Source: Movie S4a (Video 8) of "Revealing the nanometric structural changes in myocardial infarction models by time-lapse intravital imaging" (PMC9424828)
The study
The authors image the beating heart in living mice through an opening between the ribs, using a two-photon microscope. They combine a tissue stabilizer (a ring with a glass coverslip resting on the heart) with triggering of image acquisition by the R wave of the electrocardiogram (ECG), and apply this to healthy and diseased hearts.

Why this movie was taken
It belongs to a pair comparing the stabilizer alone (S4a) with the stabilizer plus ECG triggering (S4b). If this is S4a, acquisition is not triggered by the heartbeat. Red is most likely di-2-anepeq, a membrane dye injected into the tail vein to label heart muscle cells; the legend does not name it. Single panel, 12 frames, printed clock 0 to 6.88 s, about 0.63 s apart. Mice hearts beat about 6–8 times per second. The printed scale bar is 50 µm, although the legend says 200 µm.

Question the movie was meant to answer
How do the position, shape and sharpness of the tissue compare from frame to frame under this acquisition condition?

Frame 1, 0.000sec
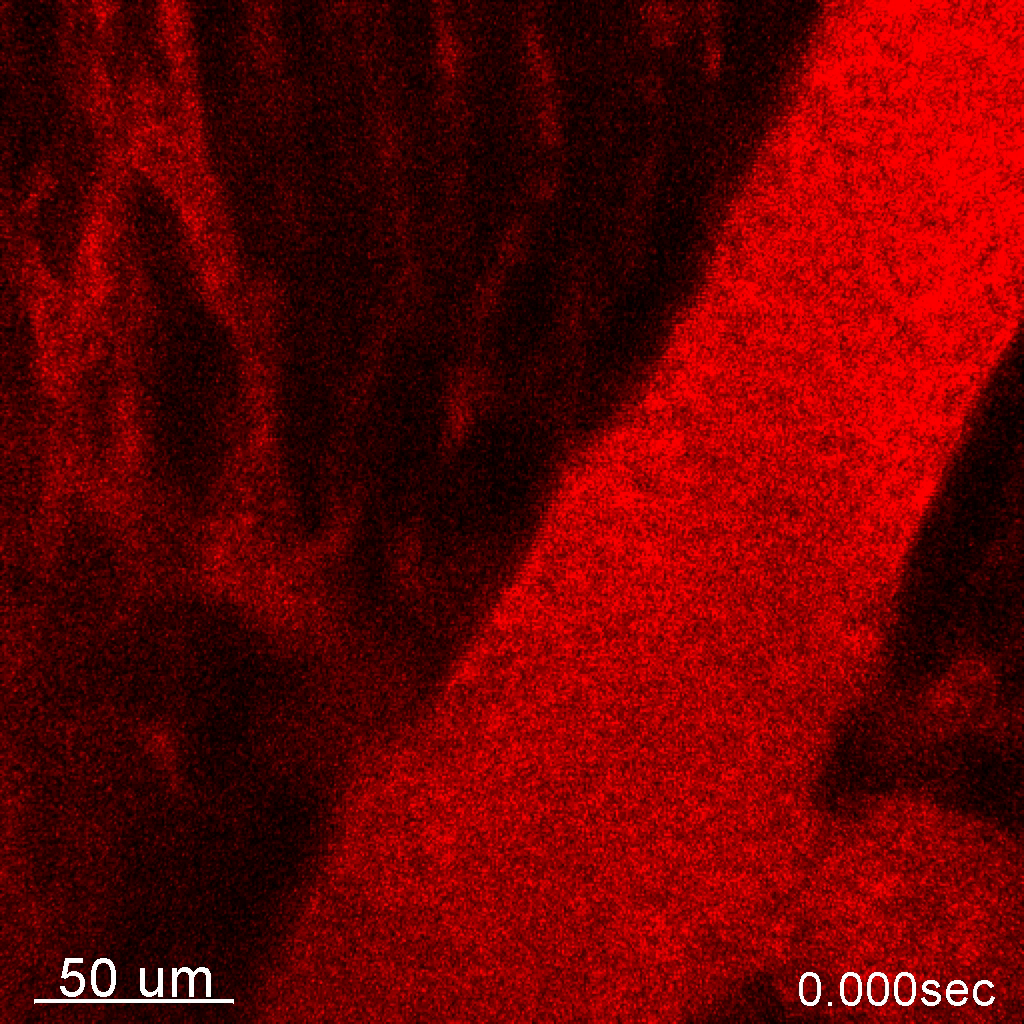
This is the wall of a living, beating mouse heart, held under a coverslip ring. Heart muscle cells shorten with each electrical wave, while coronary vessels threading between them deliver blood and drain it. The broad, evenly filled band is probably a coronary vessel with dye in its plasma, joined by a branch at its lower end. It is about 77-84 µm across by the printed bar, widening toward the branch, and it lacks the striations or cell outlines expected of membrane-stained muscle. A dye that labels membranes after tail-vein injection would first fill the blood, so this reading fits, though the frame cannot prove it. The dimmer strands alongside run roughly parallel and partly branch; the finer ones are about 5-8 µm wide and the arms of one fork 10-12 µm. They are probably capillaries and small vessels, since capillaries in the heart run between the muscle fibres (PMC6803816), though stained boundaries between muscle cells remain possible. The muscle cells themselves remain dark.

The experiment asks how much contraction still displaces this tissue when the ring restrains it but, if this is S4a, scanning ignores the ECG. At 6–8 beats per second, about four or five beats would pass between successive frames, so different lines of one image may record different phases of the beat.

For now, the large vessel's walls are fairly continuous, with shallow bends that could be anatomy or motion during scanning. The fine strands are soft-edged. One frame cannot separate these, nor assign a phase of contraction.

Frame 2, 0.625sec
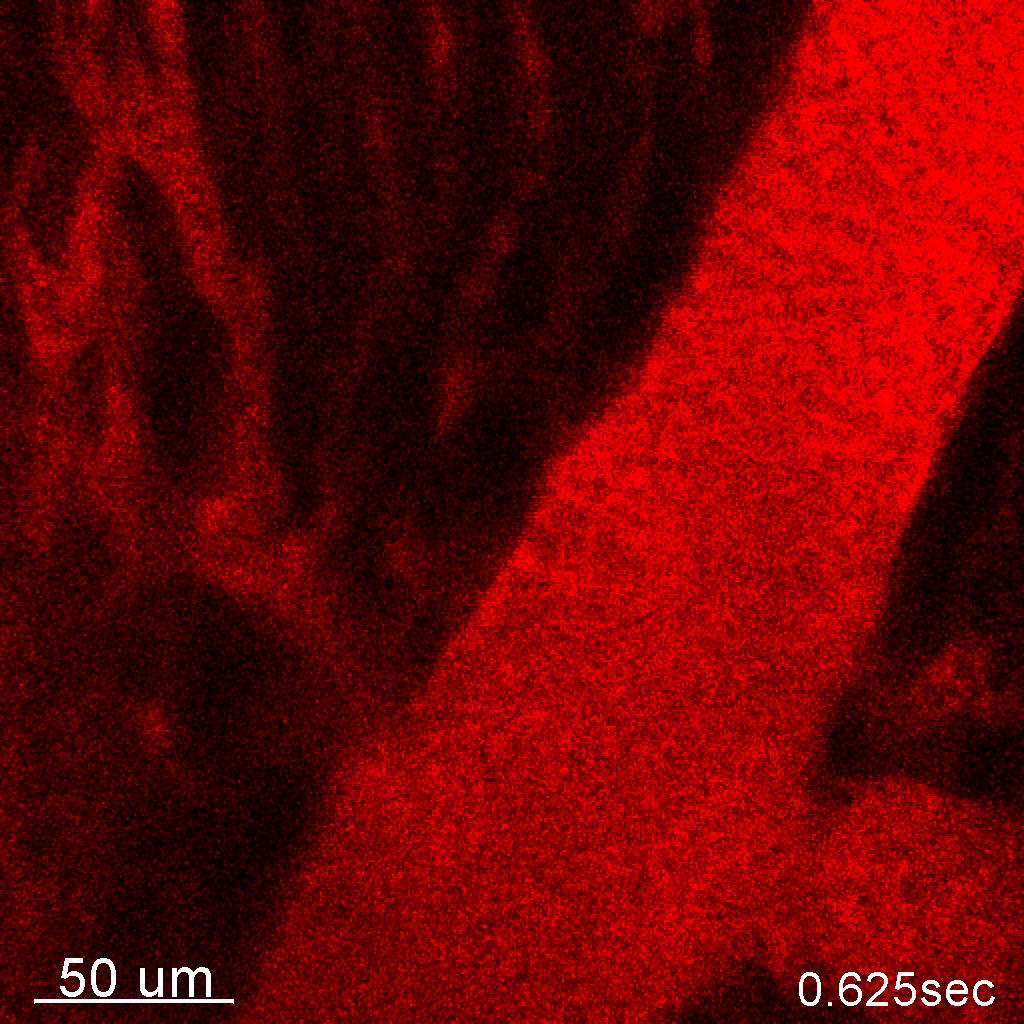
The heart wall has moved as a nearly intact block: the large vessel, its side branch and the finer strands beside it have all shifted the same way by about 3–6 µm. The shift looks somewhat larger toward the lower part of the field. That could be slight stretch of the muscle, or different lines being scanned at different moments of the beat. The vessel's calibre has not visibly changed, so this looks like the wall being carried along rather than the vessel filling or being squeezed.

The shallow bend in the vessel wall and the notch at the branch return and travel with the tissue, which favours anatomy over scan distortion for those features. Four or five beats probably passed unseen, so the offset may reflect a different contraction phase, or breathing. The ring evidently limits the displacement between these two frames, but so modest a change would also fit the triggered partner movie.

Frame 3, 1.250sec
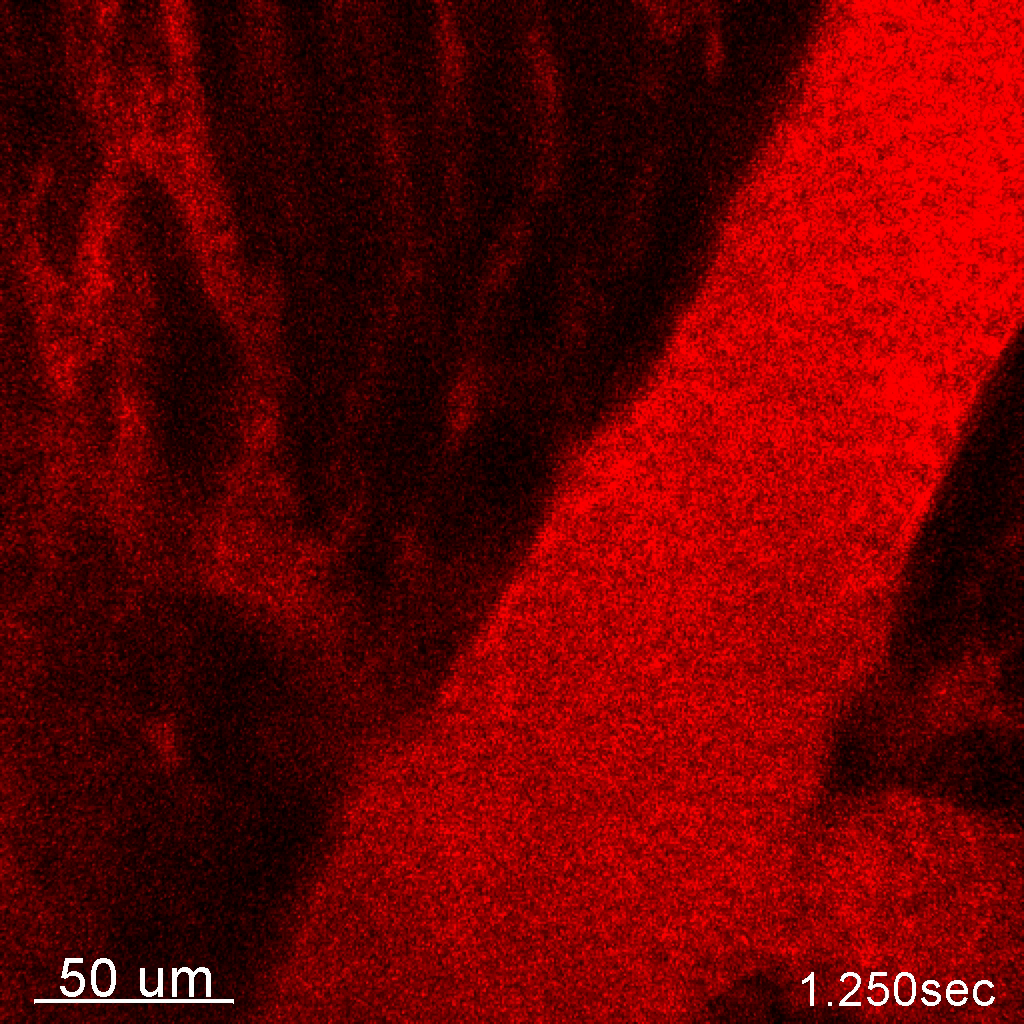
The heart wall has swung back: the large vessel, the branching strands beside it and the small isolated bright spot have moved together by about 4 µm, obliquely toward the branch side and the vessel's branching end. This undoes most of the previous shift and leaves the tissue within about 1 µm of where it began. A wall that returns like this is being displaced and restored, as contraction or ventilation would do, which makes steady one-way slippage under the ring an unlikely cause of these first two moves. The vessel keeps its calibre, so there is still no sign of it filling or being squeezed. The same fine strands stay recognisable, so the imaged layer has probably not moved far in depth.

The shape is not perfectly constant. The small dark hook where the side branch leaves the vessel has become a plainer corner, and the bend in the opposite wall looks a little smoother. Local muscle strain, a slight depth change or scanning during motion could each cause this, so my earlier reading of the notch as stable anatomy holds only for its general form.

With several beats probably unseen, contraction at a different phase and ventilation cannot be told apart.

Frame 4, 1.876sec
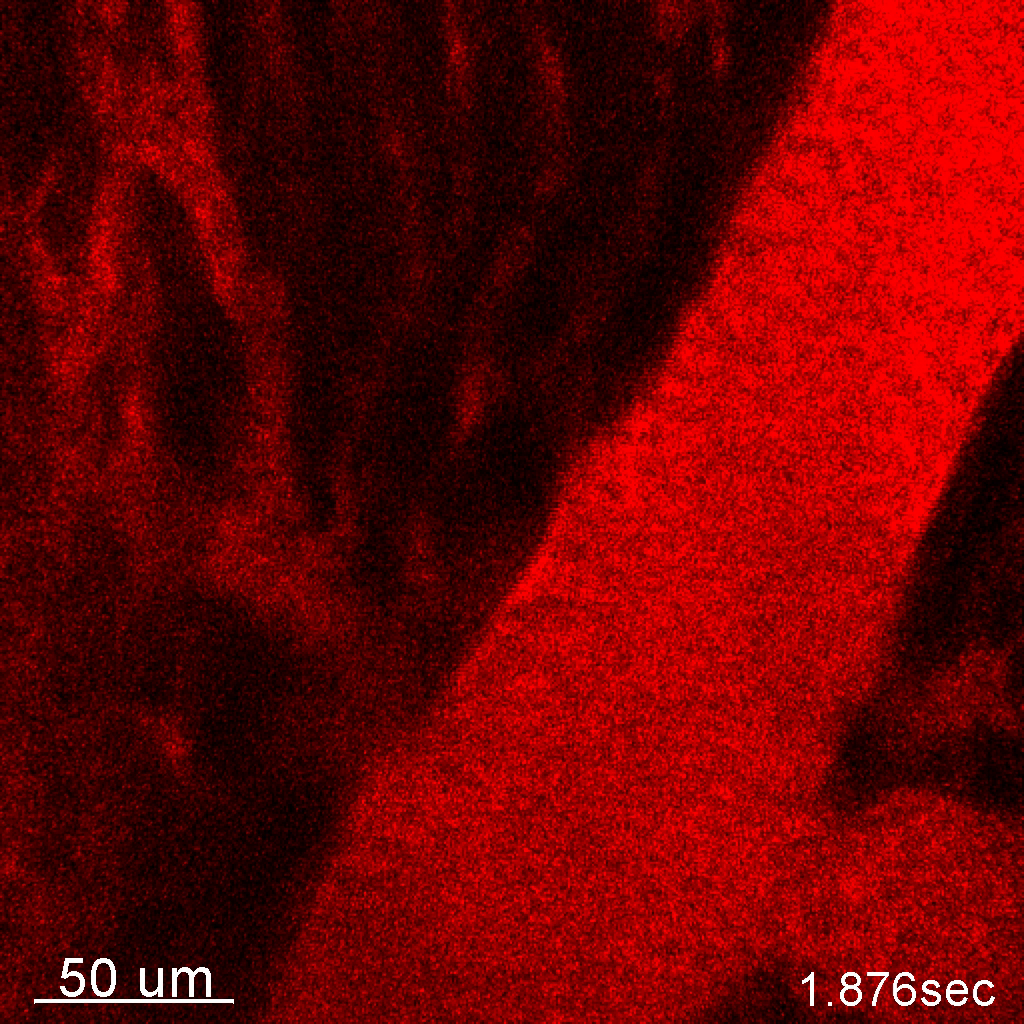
The heart wall has shifted again as a nearly intact block, but by less, about 2 µm. The large vessel, the fine branching strands and the small isolated bright spot all move together toward the side where the branch leaves. The vessel's calibre still shows no clear change, so the surrounding muscle is probably carrying it along.

The wall bend that had smoothed is now a clearer step, and a slight hook has partly returned at the branch corner. This favours reversible deformation or scanning at another moment of the beat over lasting distortion. The fine strands are no sharper or softer overall than before, so the tissue probably lies at much the same depth and was no steadier while it was scanned.

The mottling inside the vessel looks like noise, without streaks that would report blood cells excluding the dye. Such a small offset still does not distinguish untriggered from triggered acquisition.

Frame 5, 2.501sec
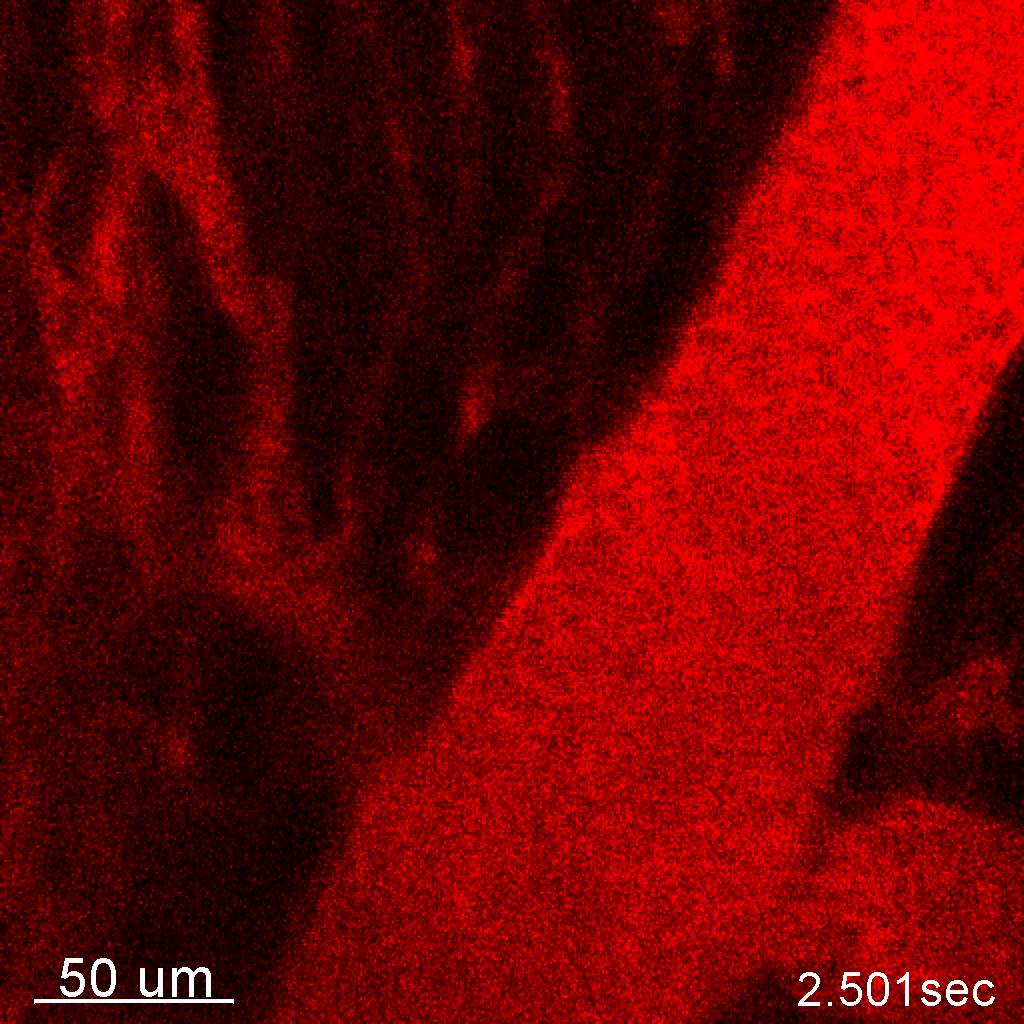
The heart wall is still being carried by small amounts with little deformation. Most landmarks, including the forked strand, the small bright spots and the step in the vessel wall, have moved together by only about 1-2 µm, further toward the branch side and toward the vessel's branching end. The lateral part continues the last interval's direction, which could come from slow slippage under the ring or breathing as well as from sampling another phase of contraction.

The large vessel keeps its calibre within the uncertainty of its soft edges, so pulsatile filling is still not evident. The dark cleft at the branch corner now reaches a little deeper into the branch mouth. Since this corner keeps changing while the wall step stays recognisable, slight local strain or a small depth change probably affects it most.

The forked strand has an abrupt shoulder, but the vessel wall scanned on the same lines has no matching jump, so sudden whole-tissue motion during scanning is an unlikely cause.

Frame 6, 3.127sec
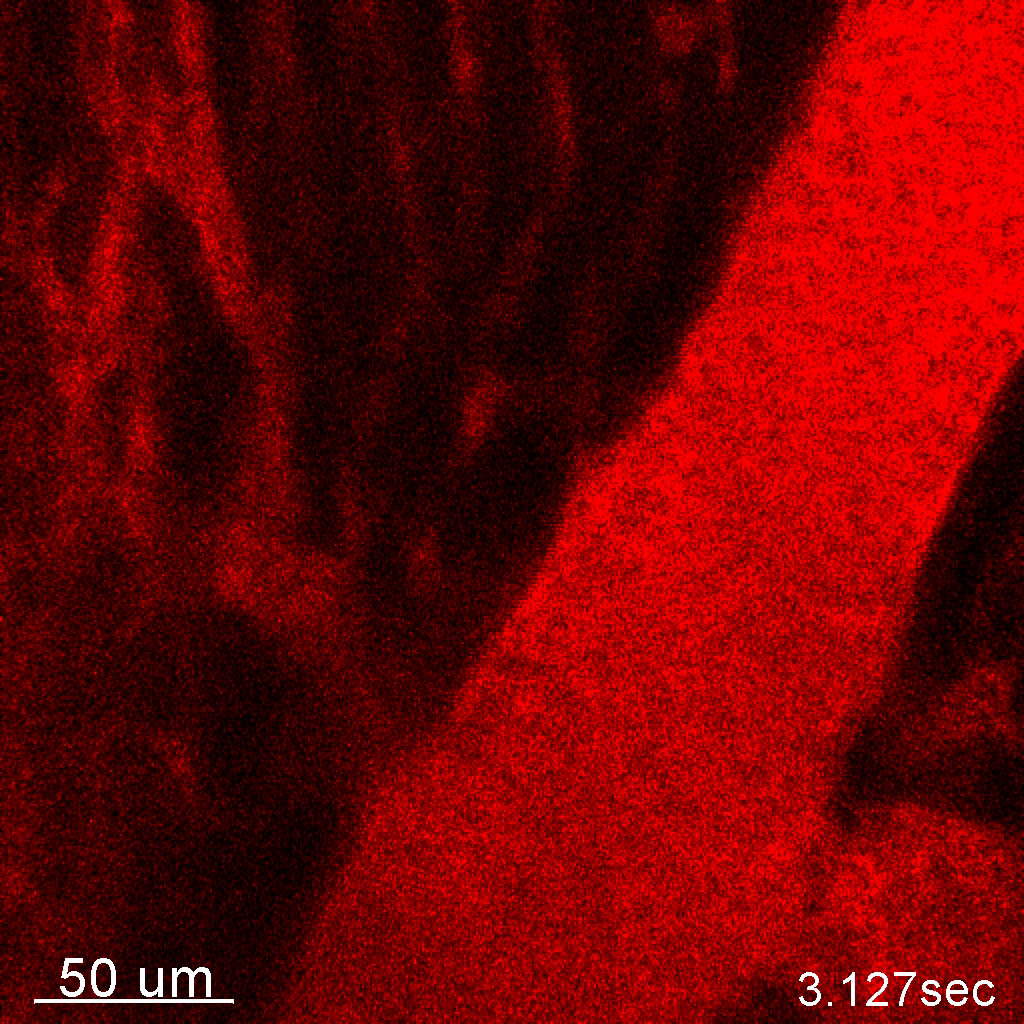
The heart wall has moved only slightly this time, about 2 µm, mostly continuing toward the vessel's branching end. Both walls of the large vessel have shifted together without a resolvable change in calibre, so the muscle around it is still carrying the vessel along, with no sign of filling or compression. The fine strands and the isolated spots have travelled by nearly the same amount, so the muscle between them shows no measurable strain.

The forked strand's shoulder has softened but is still there, at the place where the bright arm meets a dimmer strand, as it was in earlier frames. It is therefore probably a real junction, whose outline changes a little with depth or noise. Neighbouring lines of the image show no sudden offset, which continues to argue against a jerk during scanning.

The same direction over successive intervals favours slow drift or breathing, but contraction sampled at different phases could still contribute.

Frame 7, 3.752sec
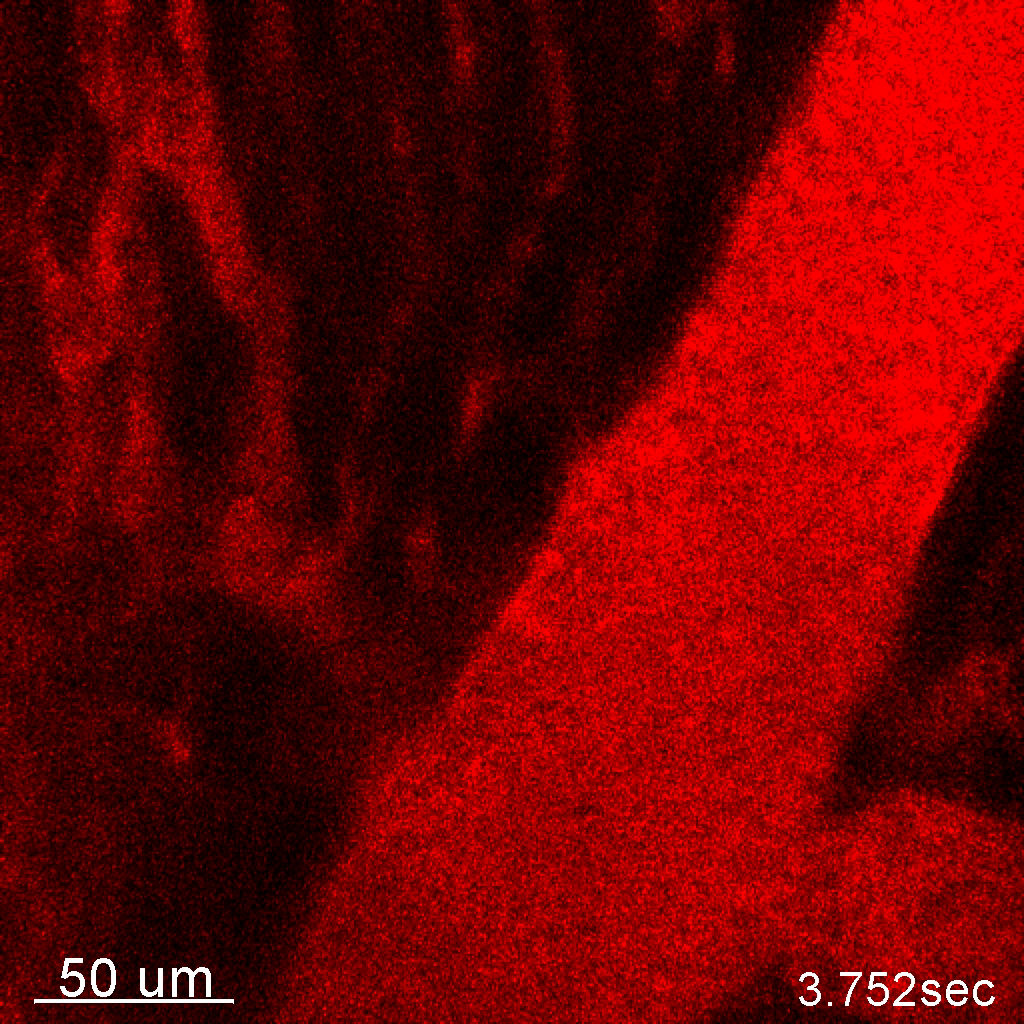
The heart wall has reversed direction: the large vessel, the forked strand and the small isolated bright spots have moved back together by about 2-4 µm, away from the vessel's branching end and, in places, slightly away from the branch side. This turnaround argues against steady one-way slippage under the ring, which my last two notes allowed. It suggests a recoverable movement, such as breathing or contraction sampled at a different phase, though frames this far apart cannot separate the two.

Both walls of the large vessel have shifted by similar amounts, so its calibre shows no resolvable change and the surrounding muscle is probably still carrying it. The hooked branch corner has opened into a straighter, simpler edge, much as it did at 1.250 s, while the step in the opposite wall remains. That recurrence favours reversible local strain, a small depth change or scan timing over lasting tissue distortion. The fine strands remain recognisable, so any shift in depth is probably small.

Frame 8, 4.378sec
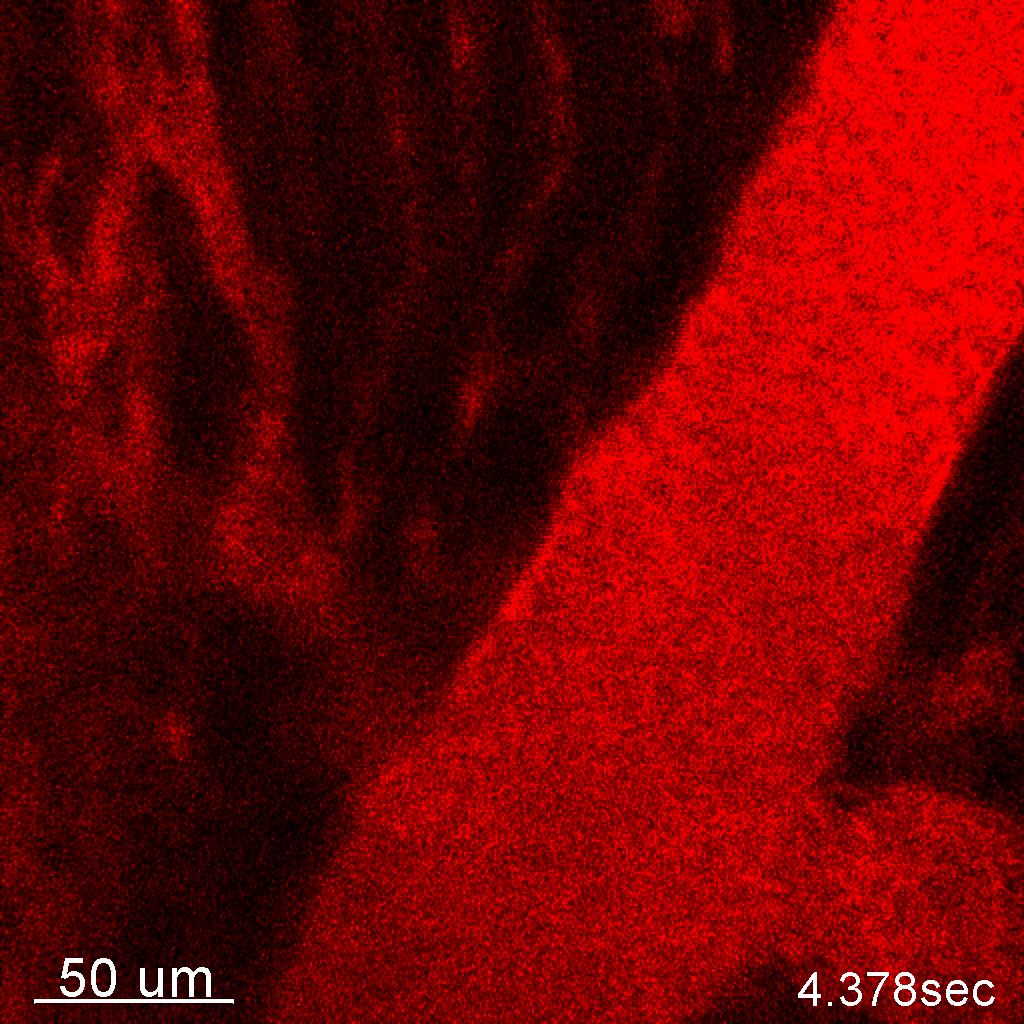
The heart wall is continuing its return, moving about 1.5-2 µm away from the large vessel's branching end. The branch corner, the step in the vessel wall and most strands have shifted by similar amounts, so the tissue again behaves as a nearly rigid block without resolvable muscle strain. Different lines of the image also agree closely. If each frame takes most of the interval to scan, continuing contraction would be expected to displace some lines relative to others, so the beat is either well restrained here or sampled at a similar phase along the frame. The vessel's calibre still shows no resolvable change, so its displacement again points to transport by the surrounding muscle.

The dark hook at the branch corner has returned, although the tissue kept moving the same way as when the hook opened. The corner's shape therefore does not simply follow overall displacement; contraction phase, scan timing or a small depth change is probably involved.

Two successive steps in one direction need not mean a slow movement: heartbeat and ventilation may both be sampled too sparsely here, and either could masquerade as gradual drift.

